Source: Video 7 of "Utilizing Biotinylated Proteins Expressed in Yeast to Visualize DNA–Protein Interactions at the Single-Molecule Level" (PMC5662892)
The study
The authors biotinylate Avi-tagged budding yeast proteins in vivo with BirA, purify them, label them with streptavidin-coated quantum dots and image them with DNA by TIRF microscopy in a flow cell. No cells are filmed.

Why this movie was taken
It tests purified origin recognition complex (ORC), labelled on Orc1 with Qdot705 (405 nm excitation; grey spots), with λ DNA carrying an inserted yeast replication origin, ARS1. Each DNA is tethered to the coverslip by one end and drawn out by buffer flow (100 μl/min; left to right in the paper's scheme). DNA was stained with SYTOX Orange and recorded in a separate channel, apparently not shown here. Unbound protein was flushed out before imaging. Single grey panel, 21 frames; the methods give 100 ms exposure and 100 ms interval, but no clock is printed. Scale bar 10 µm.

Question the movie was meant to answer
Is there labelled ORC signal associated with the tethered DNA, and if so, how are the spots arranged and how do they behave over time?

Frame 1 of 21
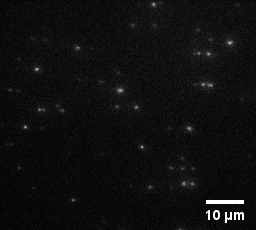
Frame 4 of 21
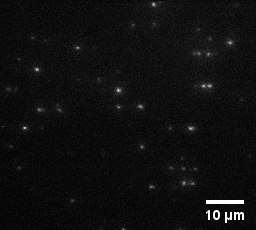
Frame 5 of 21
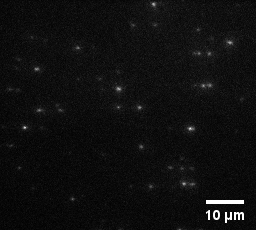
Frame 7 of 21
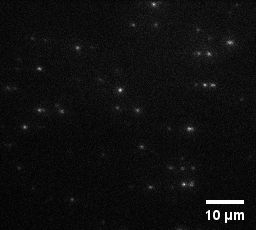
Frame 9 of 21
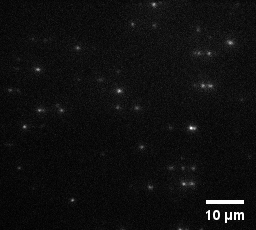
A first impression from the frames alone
ORC gathers about midway along different DNAs and leaves the tether-side part nearly empty. Seen: complexes sit midway along the DNA, at its free end or in between. The earlier count against the DNA recording was 9 midway, 11 at the free end, 10 between and 1 in the upstream 40%, out of 31 spots on 13 molecules. One ARS1 site cannot explain several complexes per DNA, and random binding should not empty one side. Established: λ DNA has a GC-rich left arm and its most AT-rich stretch near the middle, and ORC favours AT-rich DNA. Inference: all DNAs are probably tethered by the left end, so ORC is reading base composition, with or without ARS1. A creative alternative is that ORC, which bends DNA, is disfavoured where tension is highest, next to the tether.

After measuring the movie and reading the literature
Origin-binding protein avoids one arm of viral DNA
On 14 flow-stretched phage DNAs carrying a yeast origin, only 1 of 31 labelled ORC spots lay on the 40% of the DNA next to the anchor; the paper already plots this, links it to AT-rich DNA and repeats the experiment with the DNA anchored by its other end.

Two tests cannot be run here: no movie shows ORC on λ DNA without ARS1, and none varies the flow. So 'with or without ARS1' and a small effect of tension stay untested. My own inversion count is also only partly in favour, as given below.

The observation is right. Video7 is the ORC channel of the λ-ARS1 field printed in Fig 4D; Video6 is its DNA. On 14 complete molecules, 1 of 31 spots lies in the 40% of the DNA next to the anchor, and that one sits on the anchor. Fifteen lie between 0.45 and 0.65 of the length and 12 at the free end. Even if only 30% of the base pairs lay upstream, so few spots would have p = 2e-4. The emptiness is the strong part; 'midway' alone is not significant (p = 0.07), and the free end is as full.

A second left-tethered field, which also carries ARS609, is less clear: 6 of 29 upstream, not significant once uneven stretching is allowed for.

The first reader offered sequence or tension. Tethering by the other end separates them. In the right-tethered field (Video14), 14 of 35 spots lie upstream, against 1 of 31 in Video7 (p = 0.0003). But Video14 carries ARS609 and Video7 does not. The fair pair, Video11 and Video14, gives 6/29 and 14/35: p = 0.11 by spots, 0.017 by molecules. The map is no full mirror image either; 10 of 35 spots remain in the downstream 40%, and background is higher in that field. So my counts show that the upstream part need not be empty, not that the whole map flips.

The stronger evidence is the paper's. It states the left-end tether (Fig 4C), plots a GC-rich left arm and AT peaks near 22-29 and 48 kb (Fig S4), shows 0-20 kb nearly empty in 342 positions (Fig 5A), and shows a strong peak 17-18 kb from the anchor in 310 positions after inversion (Fig 6C). The authors say that off-origin sites are AT-rich, that uneven stretching feeds the free-end peak, and that ARS1 cannot be separated from its AT-rich neighbours.

I therefore hold sequence to be the main cause at about 85%. Base composition as against origin-like motifs is inference. The nearest other paper opened, PMC9399094, shows ORC stable at ARS1 and mobile elsewhere on λ-ARS1 with Cdc6. Nothing new is left: the distribution, its explanation and the decisive test are in the source paper.

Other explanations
1. Tension next to the tether excludes ORC (main cause about 7%; a minor share open). Against: upstream part not empty in Video14 (14/35; without spots on the tether 11/35 versus 0/31 in Video7, p = 0.0005); Fig 6C peak at 17-18 kb from the tether. For: my two same-DNA fields differ only weakly (p = 0.11) and the map does not mirror; the ARS609 site placed upstream could overcome a tension penalty.
2. Surface or tether blocking of Qdots (about 2%). Against: same counts; about 6% of positions in the first kb of Fig 6C.
3. Uneven stretching (contributor; about 5% as main cause). For: the authors use it for the 2-4 kb shift and the free-end peak; spots remain at the free end in both tethers, as it predicts. Against: 1/31 is still p = 2e-4 with only 30% of base pairs upstream.
4. Chance or background Qdots (about 1% for Video7). Against: p values above, 3 decoys in twice the area. In Video14 background is not negligible.
5. ORC sliding under flow to the free end (open as a contributor to the end peak only). Against: free-end share falls from 12.8% to 5.8% under the same flow when inverted. Not tested here.

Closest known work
PMC5662892 (source paper, opened): same distribution, same AT explanation, same other-end test. Left as new: nothing beyond a sentence naming the empty left arm. 
PMC9399094 (opened in passages): nearest other paper; ORC on λ-ARS1 in optical tweezers, stable at ARS1 and short-lived or diffusive elsewhere with Cdc6. Differs: held at both ends, Cdc6 added; no AT-linked map in the passages I read. 
PMC7998030 (opened in passages): ORC diffuses and halts at an origin on a 21-kb DNA of unknown orientation. 
PMC10593741 (opening of the abstract only). 
Duzdevich 2015 Mol Cell: not found, not opened; cited by the source paper for ORC on AT-rich sites in the centre of native λ.

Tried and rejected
For Video7 rejected: background (decoys), threshold choice, transient effect (time blocks), spot-detection bias (intensity profile), clustering of spots by molecule (whole-molecule shuffle), and uneven stretching as the sole cause. Tried and not supported: a full mirror image on inversion in single fields. Failed or replaced: a check (syntax error), a check segmentation (merged DNAs). Overlapping or edge-cut DNAs were excluded by length; in crowded Video14 some spots may be mis-assigned.

